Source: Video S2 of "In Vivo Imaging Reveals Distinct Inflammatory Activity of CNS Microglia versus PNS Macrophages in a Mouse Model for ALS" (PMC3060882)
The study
The authors use time-lapse two-photon microscopy in living, anaesthetised mice to follow microglia in the spinal cord and macrophages in peripheral nerves at different ages of the SOD1-G93A mouse model of ALS, and compare them with control mice. They also cut single axons with a laser to test how the cells behave.

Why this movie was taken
It is a control recording, a closer view of a single-axon cut in the lateral column of the lumbar spinal cord. The mouse is 120 days old and does not carry the mutant SOD1 gene. Microglia express EGFP (shown green to yellow-green); projection neurons and their axons express EYFP (shown red). The laser was focused for about 2 s on one axon at 0 min; the lesion site is autofluorescent and is marked by an arrow. Rostral is left. Each frame is a maximum intensity projection of a z-stack, about 65 s apart, running from 15 min before to 60 min after the cut; the clock is printed. Scale bar 20 µm.

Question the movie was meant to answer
What, if anything, do the microglia and the cut axon do before and during the hour after the laser lesion, and where?

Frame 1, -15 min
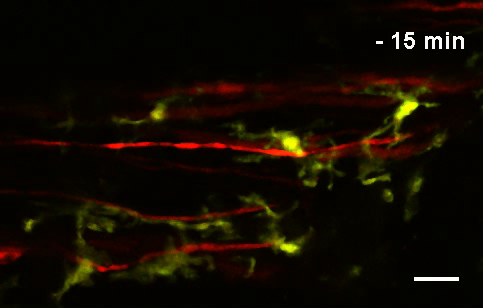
The lateral column of the lumbar cord is white matter, where long axons carry signals along the cord and microglia stand guard between them. EYFP fills the cytoplasm of a subset of projection axons, so they appear as smooth, continuous cables running rostrocaudally; their unlabelled neighbours, myelin and other glia occupy the dark space. Those that seem to stop probably just leave the imaged depth.

EGFP marks the microglia, which look ramified and unprovoked: compact bodies roughly 10 µm across, spaced some 50 µm apart, send branched processes in several directions, some running along axons. Several lie against axons, but no group of cells or processes converges on one point, and the brighter axons show no break or end bulb. One still frame cannot show motion, but in healthy CNS such processes constantly extend and retract while the bodies stay put.

The laser will sever one axon. In other work, ATP leaking from damaged cells acts through microglial P2Y12 receptors to draw processes to an injury within minutes. The cut therefore tests whether these non-mutant microglia can detect and localise damage, and what the severed axon's stumps do. The 15 minutes beforehand provide each cell's own baseline.

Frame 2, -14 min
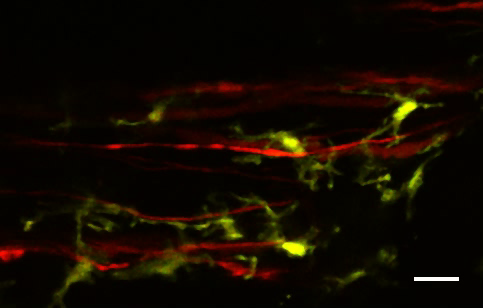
The microglia are still at rest: over this minute their bodies hold their places between the axons and their main branches keep the same layout. The caudal cell beside the upper axon bundle, for example, still reaches rostrally along the bundle and sends two branches across to the bright axon below. Fine tips differ slightly in outline, which would fit the constant local probing known from healthy CNS, but one interval cannot separate that from a small change in depth.

Such a shift probably explains the larger differences. Toward the caudal end, an axon segment appears near the lowest microglia and the central axon can be followed further, far too fast for growth. The microglial pieces that appear or lengthen nearby therefore need not be new processes. The longer visible course of the central axon also supports the earlier guess that axon "ends" mark the limit of imaged depth. No processes converge on any axon, and the bright axons remain uncut.

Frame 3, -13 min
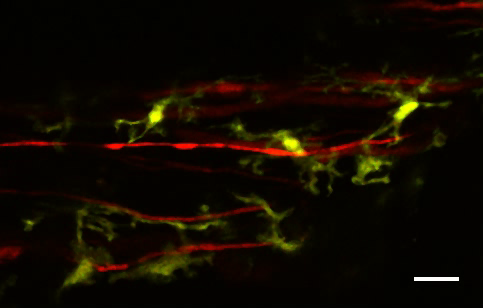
The microglia are still in their resting state; what changed over this minute is mostly which depth of tissue was captured. The lowest caudal microglia seems to lose its bright body, and the axon segment beside it vanishes, while the rostral cell near the upper axons gains a bright body and clearer branches. A cell cannot dismantle its body in a minute, and axons and microglia change together, so the cord has probably shifted slightly with breathing or pulse.

Structures that stay in view are the better guide. The lowest caudal cell keeps its forked process across the neighbouring axon, and the microglia against the central axon keeps its body and main rostral branch. Finer tips differ, as routine probing could produce, but here that cannot be separated from the shift. The central axon remains unsevered, with its thicker stretches in the same places, and no processes gather on it. After the cut, a brief fading of one cell or axon will not by itself mean retraction or degeneration.

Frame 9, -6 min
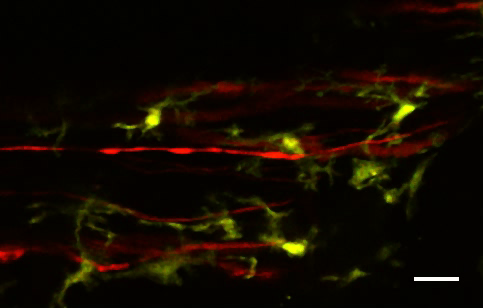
The microglia remain in resting surveillance: bodies keep their places for seven minutes while some fine branches change. The best candidate for real remodelling is the caudal cell by the upper bundle, whose caudally directed branch, about 15 µm long, shortens over several minutes and stays gone while the body stays bright. That pace, a few micrometres per minute, suits retraction during routine probing, though a tilt out of depth is not excluded.

The lowest caudal cell's body reappears by -11 min, together with an axon segment and neighbouring processes, and then stays. This supports the earlier reading that the cell was never lost and only its depth was missed. The rostral cell's branch toward the central axon comes and goes, so its direction is uncertain.

No processes gather on one point. The central axon has a thin, dim stretch near its rostral end, already present at -13 min; it is probably a dip in depth or a node of Ranvier, and should not later be mistaken for the laser cut.

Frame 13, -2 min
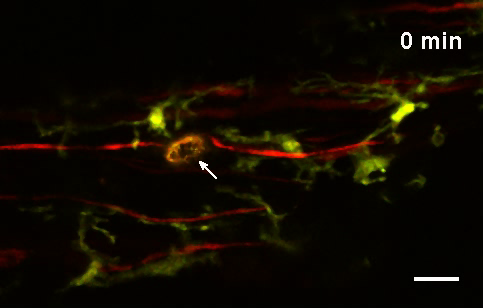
The laser has severed the central axon: its EYFP cable, continuous in every frame before the cut, now ends on both sides of a roughly 17 µm autofluorescent ring, leaving a gap of about 20 µm. The cut falls along one of the axon's thicker stretches, caudal to the dim stretch noted earlier, which remains separate. The caudal stump bends out of line, probably displaced by the expanding lesion. The ring's dark core may be a cavity in heat-damaged tissue, and its signal is not microglial EGFP. The nearby lower axons still run through, so damage looks local.

Up to the cut the microglia stayed at rest, and none yet encloses the lesion. The rostral cell's body lies within about 10 µm of it, and processes of the microglia on the central axon approach the caudal stump. These look longer, but depth shifted too: the lowest caudal body has vanished again. They are thus well placed to sense ATP probably leaking from the wound, but a directed response is not established.

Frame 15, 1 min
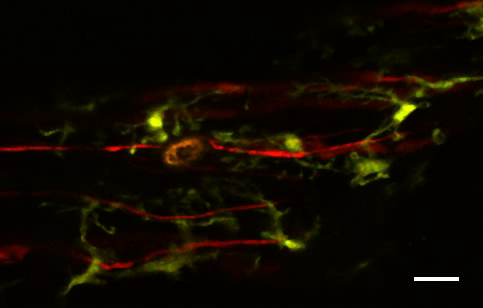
The nearest microglia are probably starting to respond to the wound. Over about 2 min (the printed clock put the cut at the previous frame, so this is roughly +2 min), the rostral cell keeps its body in place but now shows several short processes on its lesion side. The clearest, with a swollen tip, lies almost against the autofluorescent ring. Bulbous tips pointing at damage fit early chemotaxis to ATP, as described elsewhere in the CNS. Its long rostral branch is now broken up, perhaps by retraction, perhaps by depth.

Fine branches also appear between the lesion and the lower axons, but the lowest caudal body returned in the same interval, so a depth shift may have revealed them. The more distant caudal cell keeps its layout, and no process yet surrounds the lesion.

Both axon stumps stay bright beside the ring, with the gap still about 20 µm: they have neither visibly died back nor resealed into continuity.

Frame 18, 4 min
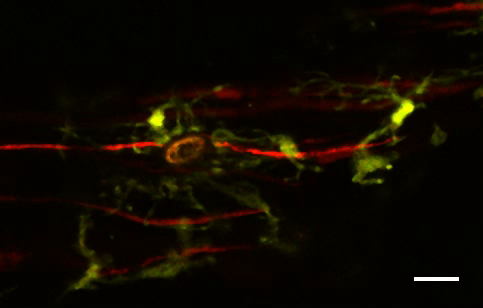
Several microglia are now turning processes toward the wound while their bodies stay put, which strengthens the case for chemotaxis, probably to ATP through P2Y12. The rostral cell has gone from one clear swollen tip to several short endings along the near border of the lesion. The cell on the caudal stump now has a continuous thin process running rostrally to a loop-shaped, roughly 10 µm ending beside the autofluorescent ring; perhaps this is a membrane ruffle or cup probing the damage.

From the lower axons, the lowest caudal cell's branch broadens into a fan pointing at the lesion. Its body flickers with depth from frame to frame, but the fan strengthens through those swings. Over the same minutes the lowest rostral cell loses its hooked side branch, possibly by retraction.

The caudal stump loses its bend and ends bluntly about 2 µm farther from the ring, suggesting recoil or slight retraction. The rostral stump holds. The lesion is not yet enclosed.

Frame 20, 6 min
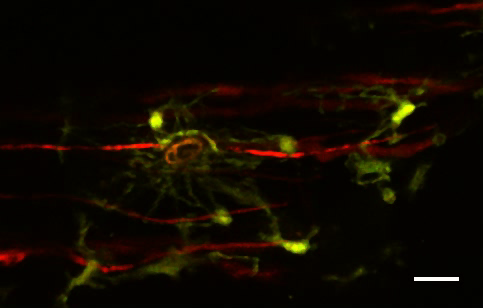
The microglia now move from pointing at the wound to starting to wall it off. By 5 min, processes form a continuous arc along the upper border of the autofluorescent lesion, reaching round its caudal edge, and the arc persists at 6 min. It replaces the loop-shaped ending, which was therefore probably a tip spreading along the damaged border; the rostral cell and the cell on the caudal stump may both contribute. On the opposite side, thin processes fan inward from around the lower axons, so several cells appear to read one source, as an ATP gradient would allow.

Depth shifted again before 5 min, revealing the lowest caudal body and another on a lower axon, so not every new branch has grown. The cell on the caudal stump has lost its branches facing away from the wound, perhaps redeploying membrane toward it.

The cut axon begins to fail well beyond the wound. Some 50 to 80 µm caudal of the lesion its EYFP cable, smooth until 4 min, has been a row of beads since 5 min, while the uncut lower axon stays smooth. This fits early acute axonal degeneration, which elsewhere starts with a rise in axonal calcium (PMC5109185). The caudal stump's bright end also lies over 10 µm farther back, with a faint remnant between: early dieback or depth. The rostral stump holds.

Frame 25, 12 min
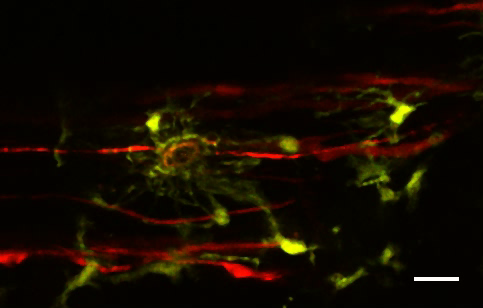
The microglia are closing their barrier around the wound, from the side that was still open. The upper arc persists, and from about 9 min swollen tips collect along the lower rostral border; by 12 min endings line much of the autofluorescent ring. Inner endings thicken while the longer spokes toward the lower axons become less distinct, as if membrane were shifting to the wound edge, though a depth change at 12 min, which exposed a lower axon and caudal microglia, could hide part of the spokes. Bodies stay put, so this is process recruitment, probably actin-driven and guided by ATP, rather than migration. The distant caudal cell sends nothing visible to the lesion.

The cut axon is now degenerating on both sides of the lesion. About 55 to 80 µm rostral, its cable looked uneven at 6 min and is clearly beaded from about 10 min, like the caudal stretch since 5 min; the uncut lower axon is unchanged, so depth alone is unlikely. Near the wound, the caudal stump reaches within about 10 µm of the ring only as a thin strand, and its bright part still ends some 15 to 18 µm away, so the earlier thinning was probably partly real. A short EYFP-bright piece at the ring's caudal edge, where the bent stump first ended, is probably its old tip, now touching microglial processes. The rostral stump ends about 2 µm farther back, only in this last frame, so retraction is unproven.

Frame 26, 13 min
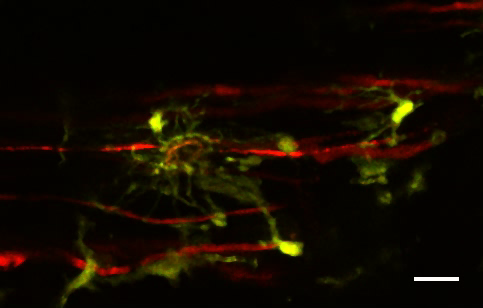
The microglia hold their barrier around the wound, with little sign of further advance in this minute. The upper arc and the swollen endings on the lower rostral border persist, while the rostral cell shows finer branches curving toward the lesion from above. Because the lower part of the autofluorescent ring fades in the same frame, the imaged depth has changed, and those branches may have been revealed rather than newly grown.

The long spokes toward the lower axons are distinct again, so their fading at 12 min was probably depth and is weak evidence for membrane moving to the wound edge. The lowest caudal cell keeps its thick branch and broad fan toward the lesion. Its short caudal twigs disappear, but so do neighbouring microglial pieces and much of an adjacent axon, so selective retraction is not shown.

The rostral stump again reaches closer to the ring, arguing against the retraction suspected at 12 min. The caudal stump holds, and the axon has not rejoined.

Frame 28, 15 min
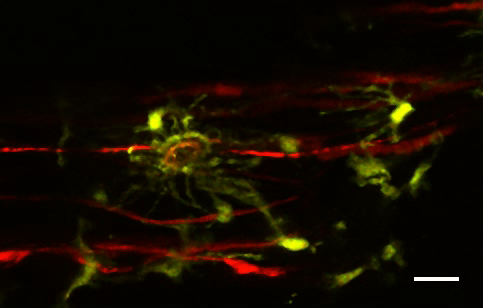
The microglia keep walling off the wound, and their barrier now looks more like a continuous sheet along its upper side. At 15 min the arc is a thick band just outside the autofluorescent ring, with curved, swollen-tipped processes of the rostral cell between that cell's body and the arc. Neighbouring tips probably spread and overlap there, but the arc and the rostral body both dimmed at 14 min and returned together, so depth accounts for part of the gain. The lower side remains a row of separate endings fed by the same radial spokes.

A microglial ending also brightens against the rostral stump, about 10 µm behind its cut end. An ending already lay there from the moment of the cut to 4 min, and fainter ones at 12 and 13 min. It dimmed and returned with the rostral body, so this is probably a recurring or standing contact seen at varying focus rather than a new one.

The lowest caudal cell's branch looks thinner while its fan persists; deeper axons appear in the same frame, so withdrawal is not shown. The distant caudal cell still sends nothing to the lesion. The stump ends hold within their usual flicker, the axon stays beaded farther out on both sides, and the gap remains.

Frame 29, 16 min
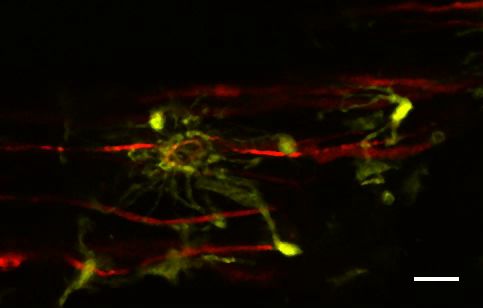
The microglia hold their barrier around the wound, and this minute mainly tests which recent changes were real. The lowest caudal cell has not withdrawn: its branch is again thick and continuous from the body into a broad, sheet-like fan facing the lesion, so its thinning at 15 min was probably depth. A flattened fan fits a lamellipodium-like spread of membrane, probably actin-driven and sustained by ATP from the wound. Its far-side twig disappears, but nearby microglial pieces and a bright axon segment fade with it, so selective retraction is not shown.

The upper arc is thinner and dimmer along with the rostral cell's body, so its thick, sheet-like look at 15 min was at least partly depth; the lower endings and radial spokes persist. The bright spot on the rostral stump dims in the same way, but a looped ending still lies against the axon there, so the contact is probably kept; what it does for the stump is not shown. Both stump ends hold, still disconnected.

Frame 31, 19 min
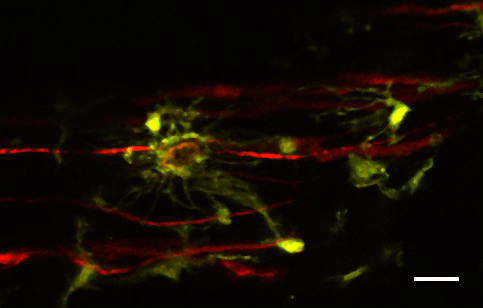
The microglia keep their barrier tight, and the remaining weak point, the lower caudal rim of the wound, is probably being covered. A bright, swollen ending appears there at 17 min, overlapping the autofluorescent ring, and remains as a thicker ending at 19 min. It may be a tip advancing onto damaged tissue, but projection cannot show whether it lies inside the lesion.

The upper arc and the rostral cell fade together at 17 min and return with short bridges between body and arc, so the regained sheet-like look is again mostly depth. The lowest caudal cell keeps its fan, now more stranded on a thinner stalk.

A microglial ending again crosses the rostral stump, about 10 µm behind its cut end. Its return makes repeated contact more plausible. The distant caudal cell's rostral branches look about 20 µm longer within a minute, too fast for ordinary growth and alongside newly exposed caudal microglia, so recruitment is not shown. Both stumps hold, still separated.

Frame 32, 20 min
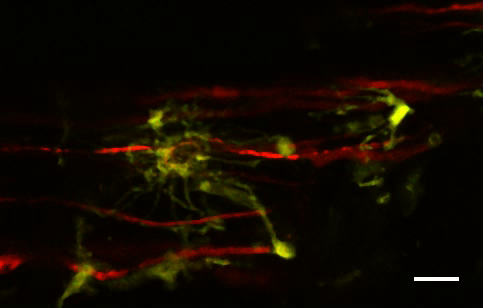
The microglia keep closing the wound's lower side: along the lower and rostral rim, endings that were separate swellings now merge into a nearly continuous band overlapping the autofluorescent ring. The upper arc and the rostral cell's body dim in the same minute, so the imaged depth has shifted again. The lower band may be partly better focus, but probably also reflects tips spreading and abutting one another.

The lowest caudal cell's fan now reads as a broad, flattened lobe with a bright, swollen front some 10 µm from the ring, perhaps a leading edge where membrane is gathering. Its body appears about 4 µm farther rostral, but the axon beside it also ends farther rostrally, so migration is not shown.

The distant caudal cell's long rostral branches are largely gone, supporting the view that their sudden lengthening was depth. The contact on the rostral stump fades together with the rostral cell's body, as it did at 14 and 17 min, so this flicker is probably depth and not repeated release. Both stump ends hold, unjoined.

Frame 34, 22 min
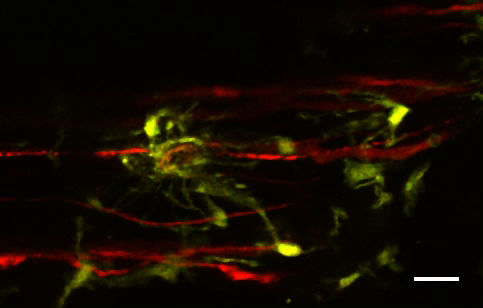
The microglia hold a barrier on all sides of the wound, with no clear new advance. By 22 min the upper arc is again a thick band hugging the autofluorescent ring, and bright bridges reappear between it and the rostral cell's body. Arc and body brightened together, so focus explains much of this. The lower band thins in the same minute, so its merging at 20 min was probably partly depth too, although its endings and radial spokes remain.

The swollen structure on the nearest lower axon, seen since 5 min with a thin spoke toward the lesion, shows from 21 min a thick, tapering process aimed at the wound. Its long presence some 30 to 35 µm from the lesion makes it a likely contributor to the spokes. The thickening coincides with deeper axons and caudal microglia, so it may be better focus rather than growth.

The lowest caudal cell's fan loses its bright front, weakening the leading-edge reading, and its body is back caudally, so it has not migrated.

A dim EYFP strand links the piece at the ring's caudal edge to the caudal stump, which supports reading that piece as the stump's old tip. The axon remains interrupted at the lesion and beaded farther out on both sides.

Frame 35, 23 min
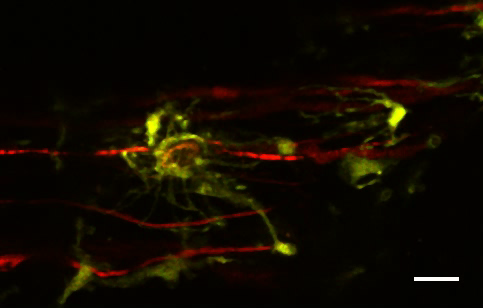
The microglia keep the wound enclosed, and this minute shows that the barrier holds while the imaged depth changes. The upper arc remains a smooth band just outside the autofluorescent ring, and endings along the lower rim again look thick and nearly merged. Their repeated thinning and thickening suggests a stable contact zone seen at varying focus, not tips advancing and withdrawing. The ending on the rostral stump is bright again.

The swollen structure on the nearest lower axon shrinks to a faint remnant and its thick process toward the wound is gone. Deeper axon segments and caudal microglia fade with it, so this is probably depth, and its role as an extra contributor stays unproven. The lowest caudal cell's body dims too, yet its stalk and broad fan remain connected and aimed at the lesion.

The EYFP strand from the caudal stump to the ring's edge is now clearer, supporting one bent stump rather than a loose fragment. Neither stump end retreats clearly, but farther out the axon stays beaded on both sides, so degeneration is continuing, and the ends remain unjoined.

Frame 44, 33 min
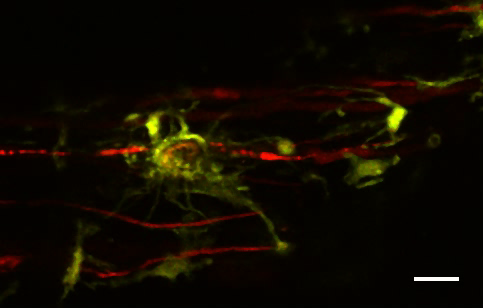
The cut axon's degeneration now reaches the caudal stump itself. From about 26 min the stump breaks into a beaded line, and by 28 to 33 min one stretch swells into a bulb roughly 10 µm long, some 25 µm from the autofluorescent ring. Unlike the earlier flicker, this builds up over successive frames and adds to the beading already present farther out on both sides. Such fragments and bulbs fit acute axonal degeneration, which elsewhere follows a rise in axonal calcium over the first hours (PMC5109185); calcium is not reported here. Weak EYFP beads still lie between bulb and ring, so dieback is not proven. The rostral stump stays bright nearly to the lesion, with swollen microglial endings on it about 10 µm behind its cut end through most of these minutes, while the axon rostral of it remains beaded.

The microglia consolidate their barrier. From 28 min the rostral cell's arched process persists and thickens into a column joining its body to the upper arc, while the lowest caudal cell's fan merges with the granular lower rim. The lowest rostral cell narrows and thickens its branch toward the lesion's side, though the adjoining axon also fades, so depth may contribute. Bodies near the wound have not migrated to it.

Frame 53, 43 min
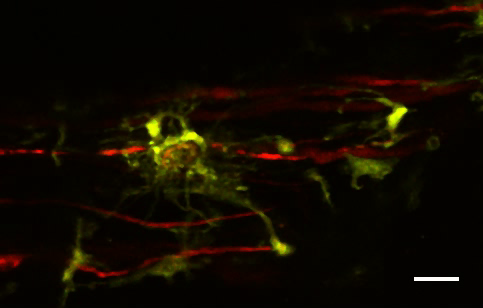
The microglia have shifted from reaching the wound to thickening their contact with it, over minutes rather than in a rush. From 36 min the arc grows bright around the rostral edge of the autofluorescent lesion, and by 43 min its top, where the rostral cell's column joins, is a dense cap. On the lower caudal rim, granular endings gather into a stout lobe while the lowest caudal cell's fan looks dimmer and more ragged. Membrane is perhaps packing against damaged tissue, but that cell's body flickers with depth, so transfer from the fan is unproven. Two round swellings beside the rostral stump at 34 min soon vanish, though an ending still crosses it. Bodies still have not migrated.

The cut axon keeps fragmenting on both sides. The caudal stump's swelling is now longer and less bulbous, and the beads toward the lesion are sparser, with a microglial ending among them. This suggests the connecting strand is failing, probably through cytoskeletal breakdown, though a piece still sits at the lesion's edge. Rostrally, the beads some 55 to 80 µm from the lesion are more sharply separated from about 39 min, and the bright stump ends 4 to 5 µm short of where it did at 4 min. Engulfment is not shown.

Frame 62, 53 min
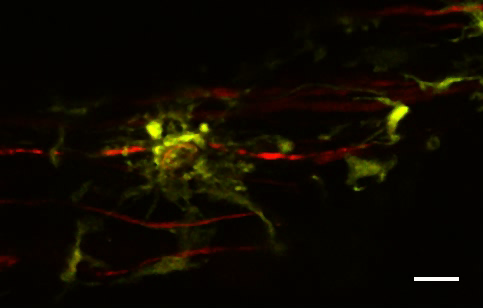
The microglia maintain their barrier without clear new recruitment, while membrane at its edge keeps rearranging. The lower caudal lobe gradually loses its compact form and the lowest caudal cell's fan becomes a broader, granular meshwork, perhaps as endings spread and ruffle over damaged tissue; uptake of debris is not shown. That cell's body fades steadily, but the axon beside it also dims from its caudal end, so slow depth drift is likelier than departure or death. The same drift could hide the thinning radial spokes.

The rostral cell's column holds until 52 min, then is interrupted, leaving a bright rounded ending above a thinner cap. This may be process retraction, but one frame cannot exclude depth.

The caudal stump keeps its swelling and separate beads toward the lesion, and the strand between them has not clearly thinned further since 43 min. The rostral stump stays bright but ends a few micrometres short of its early position, and the axon farther rostral remains a row of separate beads. Damage therefore persists on both sides, and the ends have not rejoined.

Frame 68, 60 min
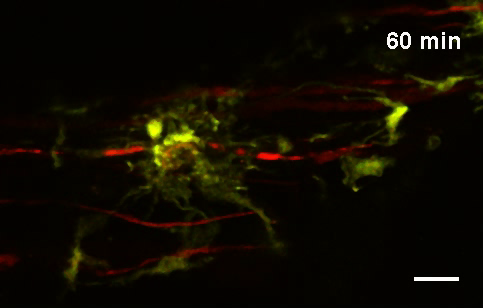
The microglia end the hour still holding a local barrier around the wound, and its parts keep remodelling. The rostral cell's column does not return after 53 min; the rounded ending above the cap is gone by 56 min and a lobed, then branched ending appears nearby from 58 min. A gap this long favours process retraction and regrowth over flicker. The arc contracts to a blocky cap while granular EGFP overlaps the fading autofluorescent ring, perhaps membrane spreading across the wound, though depth could contribute and uptake is not shown.

More than 70 µm caudally, microglia only change their edges and fine branches in place, like routine probing, so the visible response stays confined to nearby cells and their processes.

The cut axon ends the hour fragmented on both sides. The caudal stump's beads are now more clearly separated from its swelling, and the axon 55 to 80 µm rostral is still beaded, fitting continuing acute degeneration, probably cytoskeletal. Between them the rostral stump stays bright but ends about 5 µm short of its early position. The uncut lower axon is still smooth, and the cut axon has not rejoined.

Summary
Microglia in white matter monitor the tissue with motile processes while their bodies stay put. Before the cut they showed only ramified, undirected branches among intact EYFP axons. The lesion first appears in the frame labelled -2 min, which the printed clock places at the cut (so labels run slightly early, by up to about 2 min); it interrupted the central axon over about 20 µm. Within a few minutes nearby cells turned processes toward it, probably following ATP through P2Y12 receptors, as in cortex (PMC6513965), which this movie does not test. By 5 to 6 min an arc lined the upper border. By 12 to 15 min endings and radial spokes surrounded most of the wound, and from 28 to 43 min the barrier thickened. It was still remodelling at 60 min, with granular processes overlapping the fading autofluorescence. No body migrated to the wound. The cut axon degenerated on both sides: it became beaded 50 to 80 µm caudal of the lesion from 5 min and 55 to 80 µm rostral from about 10 min, while an uncut neighbour stayed smooth. The caudal stump then broke into beads and a bulb from about 26 min; the bright rostral stump persisted but ended some 5 µm shorter. The axon did not rejoin. Recurrent depth shifts mimicked many smaller changes.

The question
Before the cut, microglia kept their bodies in place and gathered nowhere (-15 min), and the axon was intact. Afterwards, cells with bodies up to about 60 µm away sent processes to the lesion: first swollen tips (1 min), then a near-complete ring (15 and 22 min), then a dense local barrier (60 min). Cells roughly 80 to 100 µm caudal showed no convergence. The cut axon stayed interrupted and fragmented both rostrally and caudally, starting within minutes and well outside the microglial barrier. The movie answers clearly for the local microglial response and for early two-sided axonal degeneration, less so for how far the stump ends retreat. Routine baseline motility, new branches and small retractions are poorly resolved because depth shifts. One lesion shows neither typicality nor mechanism.

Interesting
1. The axon beads on both sides, far from the wound and within about 10 min, yet the two stumps look different: the caudal one forms a bulb and separate beads while the rostral one stays bright and only shortens slightly. Early beading may reflect calcium spreading along the axon, as calcium starts acute degeneration elsewhere (PMC5109185); the difference may reflect separation from the cell body or unequal heat damage. I am fairly sure of both observations, not the cause. Test: cut axons of known direction with calcium imaging and thicker stacks.

2. The barrier has two forms: a smooth arc beside the rostral cell, and a broad fan on a long stalk from the lowest caudal cell. Distance, or obstruction by axons and myelin, may shape the response. I am moderately sure. Test: label single microglia, label myelin and vary lesion position.

3. The response seems to have a limit between about 60 and 90 µm, perhaps the reach of ATP or of the processes. I am only weakly confident, because few cells are visible. Test: grade lesion size, use an ATP sensor and block P2Y12, measuring recruitment against distance.

